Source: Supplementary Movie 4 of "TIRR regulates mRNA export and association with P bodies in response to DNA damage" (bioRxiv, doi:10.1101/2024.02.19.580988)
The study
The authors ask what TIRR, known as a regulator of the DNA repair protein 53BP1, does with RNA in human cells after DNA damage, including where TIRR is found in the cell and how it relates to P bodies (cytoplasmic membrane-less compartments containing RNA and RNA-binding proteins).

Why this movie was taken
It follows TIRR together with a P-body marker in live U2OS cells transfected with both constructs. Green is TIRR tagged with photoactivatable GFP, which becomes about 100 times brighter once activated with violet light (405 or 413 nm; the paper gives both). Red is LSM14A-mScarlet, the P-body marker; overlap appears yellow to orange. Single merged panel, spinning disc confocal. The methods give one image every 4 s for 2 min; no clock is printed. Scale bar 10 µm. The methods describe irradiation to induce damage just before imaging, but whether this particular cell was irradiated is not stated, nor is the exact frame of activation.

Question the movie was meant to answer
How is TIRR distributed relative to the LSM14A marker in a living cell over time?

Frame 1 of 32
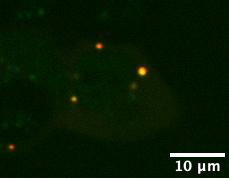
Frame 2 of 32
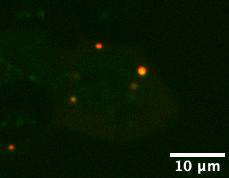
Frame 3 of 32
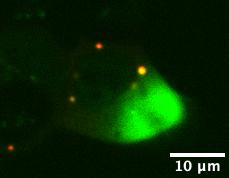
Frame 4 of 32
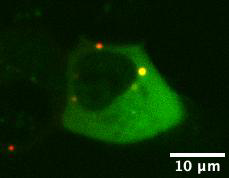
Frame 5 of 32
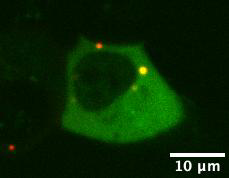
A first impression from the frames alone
A strong TIRR-channel signal precedes photoactivation and does not grow in proportion to the activated pool. Seen: the largest LSM14A body is already strong in the TIRR channel in frames 1-2, while the cytosol is almost dark. When the cytosolic tag lights up, the body gains only about as much as the cytosol beside it, and its excess later declines. Known: PA-GFP is dim before activation. Inference: if the early signal were TIRR freely exchanging at that enrichment, the body should have brightened far more. Either the condensate holds a slowly exchanging, already fluorescent TIRR pool, or much of the early signal is not TIRR (bleed-through, autofluorescence). This decides how the apparent co-localisation should be read. The merged, partly saturated display limits the test.

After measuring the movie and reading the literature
P-body green signal is there before activation
In the one cell filmed, the P bodies already glow in the TIRR colour before TIRR is switched on and then gain no more than the surrounding cytosol, so the overlap seen in this movie is weak evidence that activated TIRR collects there; where the early glow comes from is untested.

What would settle the cause, cells with LSM14A-mScarlet alone and raw channels, is not available. What follows is one movie of one activated cell.

The movie is offered as evidence that TIRR joins P bodies. The TIRR tag should be dim until violet light switches it on, so the frames before activation are a built-in control. In them, 5 of 5 measured bodies are already green. The largest has a core of 193 and 154 against cytosol at 31-34. Simulated compression does not produce this. The printed 'before' panel shows the same, without comment.

Activation then fills the cytosol. In 3 of 3 bodies that stay in focus the green gain is no larger than the cytosol's: 57 against 80, 71 against 72, and 24 against 43. The fourth loses focus. In the largest body, added green equal to a twofold enrichment would have been seen if its early signal were constant. If that early signal were unactivated TIRR in free exchange, the body should have risen by over 1,000 units. So the observation holds, and for this body the first reader's main inference holds too. The later decline is real on average but not smooth: the excess jumps in frame 3 and again near frame 29.

The source of the early green is inferred. One body outside the activated cell loses green while its red stays level for the first half of the movie. A small aperture gives a fall of about 60%, but a wider window gives about 35-40%, and this is a single weak spot. It suggests something that fades, which plain bleed-through would not do. A marker-linked signal, made of bleed-through plus a fading green form of the red tag, fits best (about 55%). Such green forms are documented for some red proteins, not for this construct. Against it, bodies in one cell differ twofold in colour ratio, and red features in the other movies show far less green. A trapped TIRR pool that was fluorescent beforehand is the main rival (about 25%).

The fading also weakens the no-gain argument. Without fading, activated TIRR in the large body is below cytosolic level; with fading as in the neighbour's body, it is 1.1-1.5 times above. Weak entry is neither shown nor excluded.

The consequence is narrow: the yellow bodies in this movie and Fig. 5C are weak evidence for TIRR in P bodies. The paper's co-precipitation, PLA and fixed-cell images are separate and not tested here.

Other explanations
1. Already fluorescent, slowly exchanging PAGFP-TIRR in the bodies, about 25%. For: TIRR co-precipitates with LSM14A and gives PLA signal; slow exchange explains the missing gain; twofold differences in green/red between bodies are natural. Against: very large enrichment is needed; E fades by 35-65% while activated TIRR in the whole cell falls only 11% over frames 5-32, so the pool would have to leave or bleach unusually fast. Whether E's cell expresses PAGFP-TIRR is unknown.
2. Autofluorescent granules, about 10%. For: green granules in neighbouring cells and in Movies 1-2. Against: green sits on every LSM14A spot measured; neighbour granules fade only about 20-25%, on a noisy measure.
3. Real enrichment of activated TIRR hidden by saturation, FRET to the red tag, or fading of the early green, about 10%. For: 11 saturated green pixels in frame 4; frame 3 rise in A; FRET to mScarlet-I is known. Against: frames 6-8 have at most 1 saturated pixel, and the early signal still needs another source.
Constant bleed-through as the only cause is disfavoured by E's fading, but E is one weak, compressed spot, so it is not excluded as the main part.

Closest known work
Nearest: PMC11551748 (opened by passages), the published version: same cell and same claim of continuous co-localisation; left over here is the measured green before activation and the lack of gain beyond cytosol in 3 of 3 in-focus bodies. PMC3527499 (opened): red proteins such as DsRed and mPlum can express as green/red mixtures; same possible cause, not shown for mScarlet or P bodies. PMC7001971 (opened): mScarlet matures slowly and mScarlet-I accepts FRET; bears on rival 3. PMC11618752 (not opened, abstract): TIRR export and degradation after damage. PMC2171635 could not be opened. Searches found no nearer case.

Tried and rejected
JPEG smearing as the whole cause: rejected for A by simulation. Falling encoder quality as the cause of E's fading: in simulation a constant true ratio is recovered within about 0.1 for qualities 30-90, and lower quality raises rather than lowers it; but the wide window halves the apparent fading, so I no longer use E to cap bleed-through at 0.1. Censored Gaussian fits to A in many late frames: discarded, width at limit and centre displaced. Wing slopes for B and C after activation: discarded, uneven cytosol. Green puncta without red as a natural positive control: mostly cell-edge noise, so synthetic injection was used. Per-frame green rescaling: not seen, off-cell floor 18-20 throughout.

